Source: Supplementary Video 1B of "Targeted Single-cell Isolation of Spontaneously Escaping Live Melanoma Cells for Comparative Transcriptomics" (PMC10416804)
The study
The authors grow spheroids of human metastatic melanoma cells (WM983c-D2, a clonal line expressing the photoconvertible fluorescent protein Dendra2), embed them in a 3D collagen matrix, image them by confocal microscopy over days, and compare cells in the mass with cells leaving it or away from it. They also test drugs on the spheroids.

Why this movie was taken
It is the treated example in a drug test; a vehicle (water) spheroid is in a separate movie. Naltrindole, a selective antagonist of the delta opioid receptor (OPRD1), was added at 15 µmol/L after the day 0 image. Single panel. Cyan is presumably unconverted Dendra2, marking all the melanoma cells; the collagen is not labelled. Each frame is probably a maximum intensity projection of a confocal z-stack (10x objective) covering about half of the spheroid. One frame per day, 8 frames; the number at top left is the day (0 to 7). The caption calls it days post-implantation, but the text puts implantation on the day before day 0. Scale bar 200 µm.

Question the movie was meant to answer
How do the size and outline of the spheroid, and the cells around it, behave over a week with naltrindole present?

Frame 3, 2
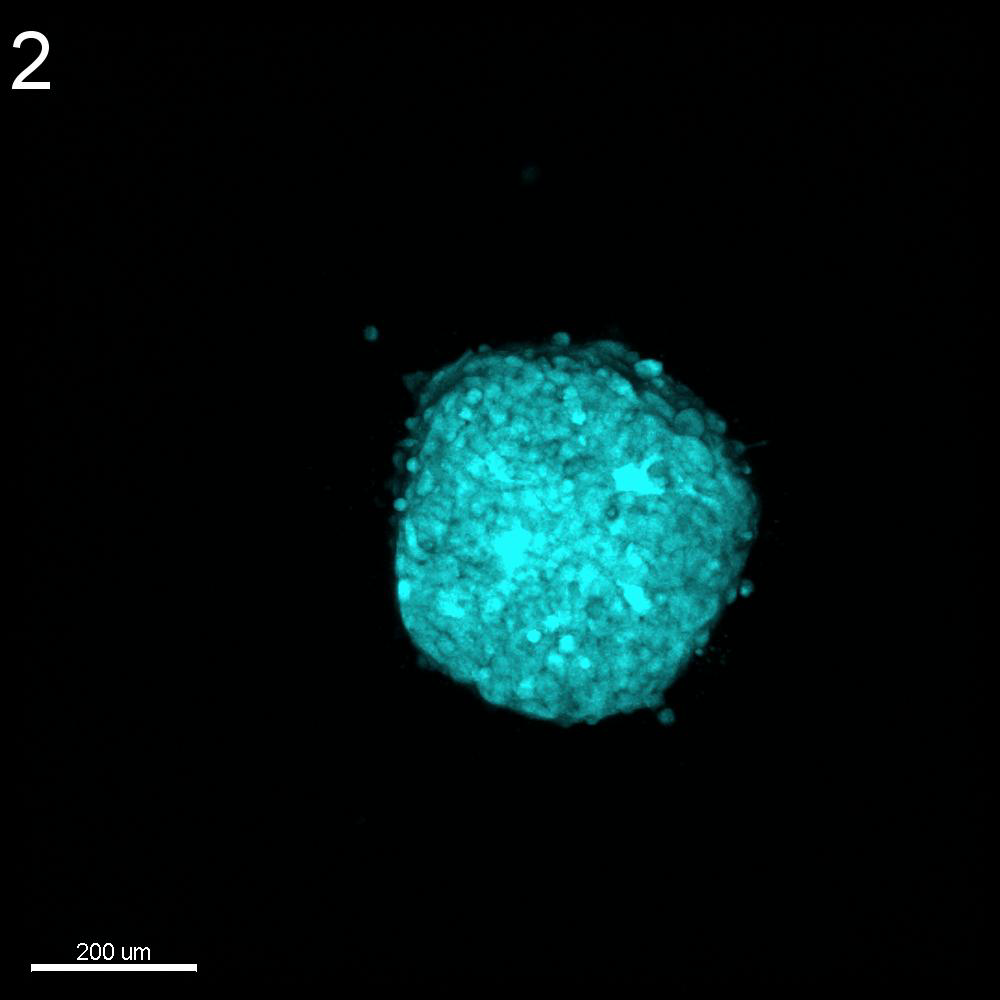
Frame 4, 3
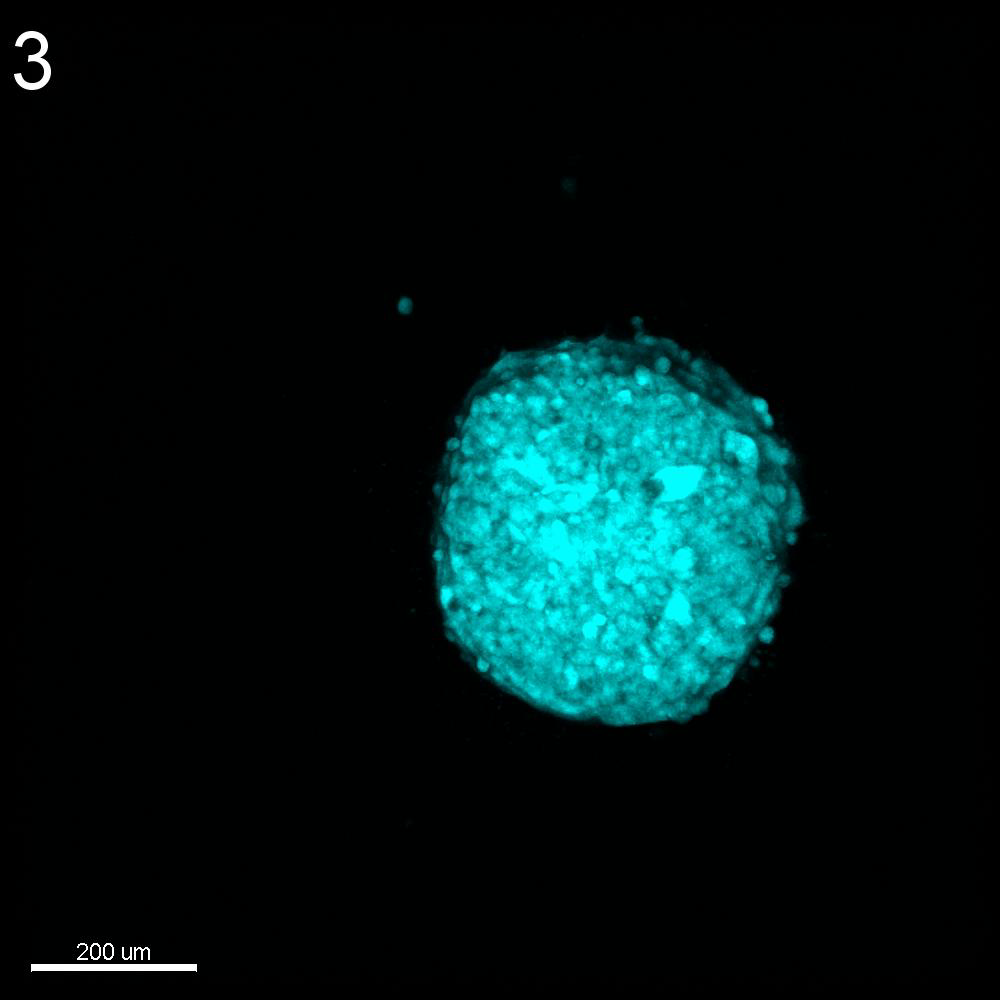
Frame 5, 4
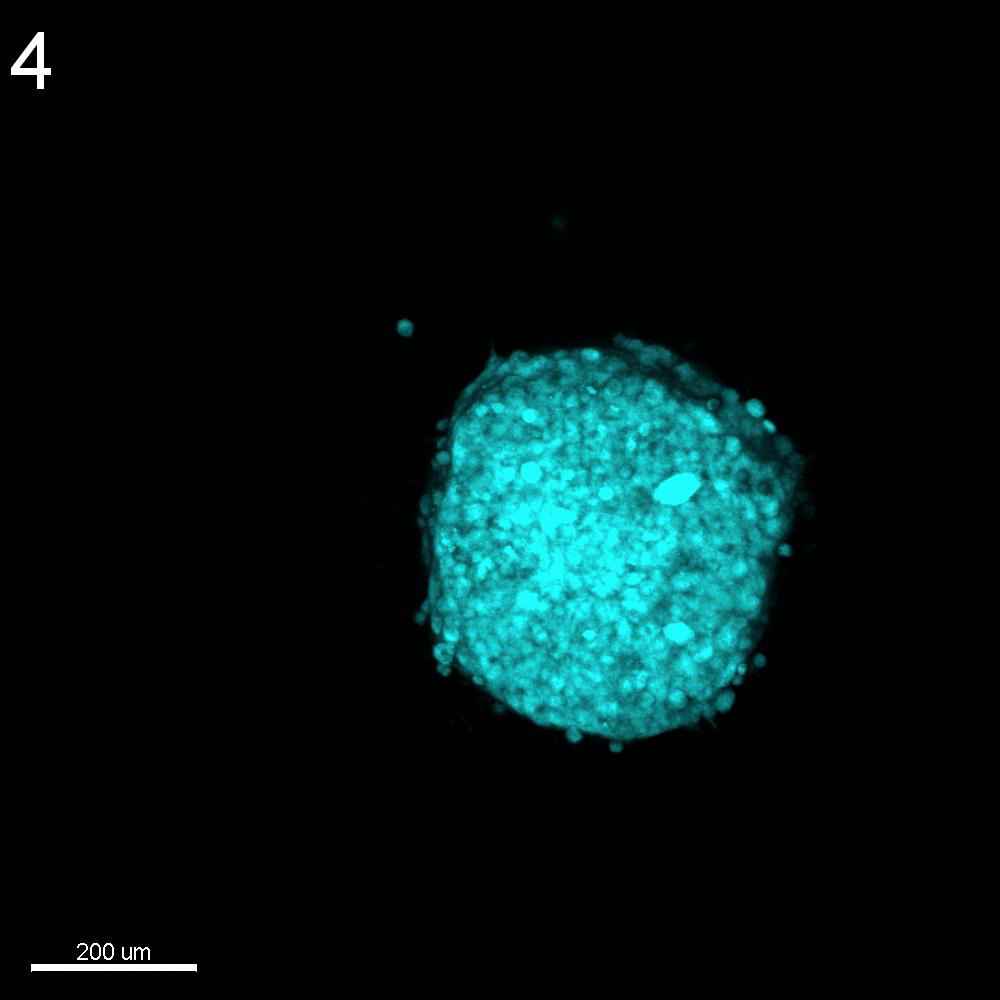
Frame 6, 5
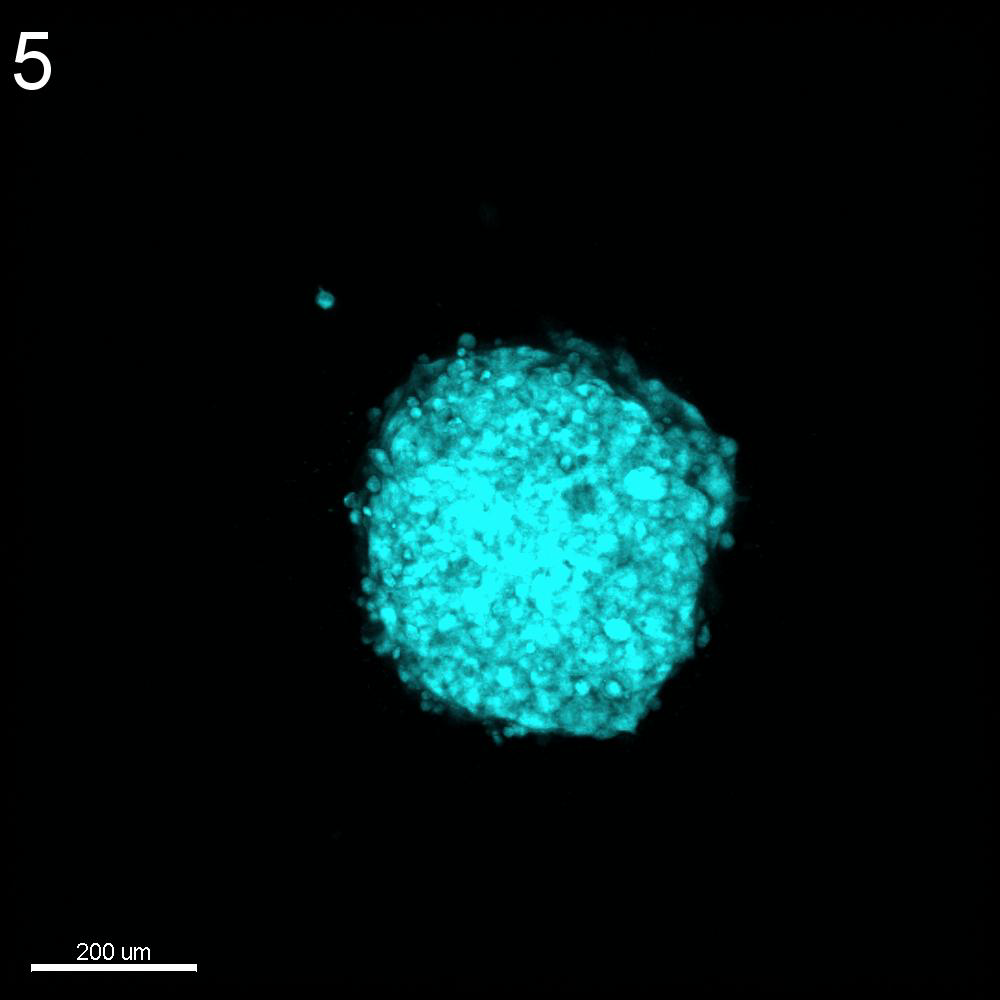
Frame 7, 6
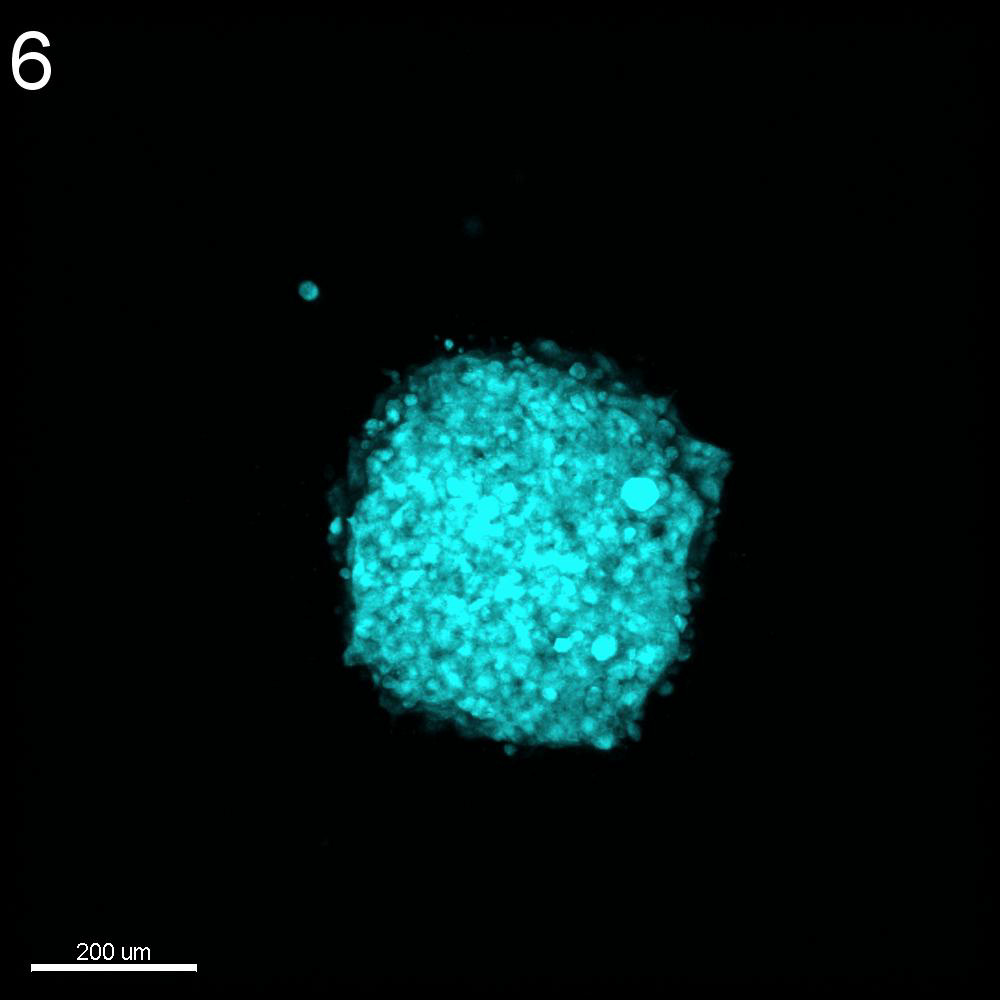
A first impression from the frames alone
The two bright bodies move apart far more than the spheroid grows. Measured roughly on the close-ups, the distance between the two bright bodies rises every day: about 140, 153, 172, 177, 190 and 194 µm on days 2 to 7, or nearly 40%. Over the same days the spheroid widens only about 5%. This measure does not depend on where the spheroid centre is drawn, so stage shift or a poor centre estimate cannot produce it. Both bodies also end nearer the rim. A mass that looks static from its width may therefore be flowing internally. Guesses include surface tissue spreading from the top of the spheroid toward its equator, the mass changing height, or large rounded bodies being sorted outward. In a projection, motion around the curved surface would look like motion toward the rim.

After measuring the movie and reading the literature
Two bright melanoma bodies drift apart
In one drug-treated melanoma ball, one pair of unusually bright bodies moved about a third farther apart over four days while the ball barely widened, perhaps because each shifted on its own among its neighbours, though the cause was not shown.

The first reader's measurement holds, for one pair of bodies in one spheroid. Two Dendra2-bright bodies, about 40 and 30 µm across, separate in projection from 142 µm on day 2 to 191 µm on day 6, rising in 4 of 4 daily steps. The spheroid's diameter rises only from 450 to 470 µm. On day 7 the lower body is ambiguous; its two candidates give 196 or 186 µm. Both bodies end nearer the rim.

The cause is not shown. True depth and ordinary labelled cells would decide it, and neither is available from these projections.

Some explanations can be narrowed. A stage shift cannot change a pair distance. Growth is too small; even the paper's mean volume curve implies about 12% linear growth. A rigid roll about the spheroid centre fails for any depths in 82-95% of trials by day 6, but is possible for the rise up to day 4.

The harder choice is between tissue flow and individual movement. The texture of the mass stretches by roughly -3 to +8% along the pair axis, depending on settings, although the method recovers synthetic stretch and finds about 10% in the growing vehicle spheroid. That speaks against uniform spreading. Next to the bodies the answer is mixed: in 3 of 8 body-steps the body clearly parts from its neighbours, in about 4 the neighbours moved much as it did, and one is unreadable. The local matches are weak. Patch pairs elsewhere in the spheroid stretch about 6% in all by median, yet 14-45% of them spread at least as much as the bright pair in a given day, partly through false matches. No single day is therefore exceptional.

I favour individual movement among rearranging cells, at about even odds, with flow in a thin layer next. Known motility nearly suffices: rates inside breast spheroids (PMC10350096) predict about 27 µm of change along one axis in four days; 49 µm for a pair noticed because it separated is not striking. Radial outward movement near the edge is known in fibrosarcoma spheroids (PMC4791242).

In what I read, the source paper follows escaped cells and whole volume, not positions inside the mass. The pair is unreported, but the kind of behaviour is known. Active outward sorting of large bodies remains possible on two bodies only. No pair could be followed in the other three movies, so repetition and any naltrindole effect are untested.

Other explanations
1. Non-uniform tissue flow or surface spreading from pole toward equator (28%). For: both bodies go rimward; about 4 of 8 body-steps agree with neighbouring texture. Against: texture stretch about -3 to +8% and median patch pair about +6%, not 34%. A thin layer at the bodies' own depth is not excluded.
2. Active sorting, migration or expulsion of large rounded bodies (10%). For: A rounds up (eccentricity .75 day 2, .25 day 7) and both go outward. Against: 2 bodies, 1 spheroid; central saturation hides bright bodies there; random movement suffices.
3. Rigid roll or tilt, with growth (7%). For days 2-6 a fixed-centre roll fails for any depths in 95, 93 and 82% of trials with 10 px centre error and assumed growth of 0, 4.5 and 12%. Against this rejection: by day 4 it fails in only 25-53%, and by day 5 in 60-88%, so the early rise alone is compatible with roll. Roll about a drifting centre or roll plus local movement was not tested.
4. Growth alone (<3%). Paper's mean naltrindole volume goes from about 1.2 to 1.68 on days 2-7 (Fig 5B), about 12% linear by my calculation.
5. Misidentified B, shift or scaling (about 2% for days 2-6). Both day 7 candidates keep the rise; shift cannot alter a pair distance.

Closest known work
Nearest: PMC10350096 (opened by passages), GFP-labelled cells tracked inside collagen-embedded MDA-MB-231 and MCF10A spheroids. Same: cells move individually within the mass. Differs: breast cells, hours rather than days, no naltrindole. Left as new: only one pair of bright bodies in one naltrindole-treated melanoma spheroid over days.
PMC4791242 (opened by passages): random motion near the centre and persistent radial motion near the periphery in fibrosarcoma spheroids; differs in invasive spheroids and 8 h tracks.
PMC7455028 (opened by passages): model of bead and cell movement in spheroids; the net flow is inward, opposite to here.
PMC11665421 (opened by passages): MV3 melanoma spheroid states classed from outlines; no internal tracking in the passages read.

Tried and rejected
Texture fits on days 0-2 and 6-7: too few consistent windows. Rotated-frame nulls: no usable fit or 6 inliers. Small-patch control pairs: at the smaller window 8, 27, 14 and 17 matches pass against 9-10 in the null, so unusable; at the larger 28-37 against 8-10, used with caution. Automatic bright-body lists in all four movies: too many merged saturated patches to link. Fixed-centre roll: mostly rejected by day 6, not by day 4. Incidental: Video 2A days 6 and 7 are the same image (difference 0.00), and Fig 6A omits day 7; irrelevant to this movie.

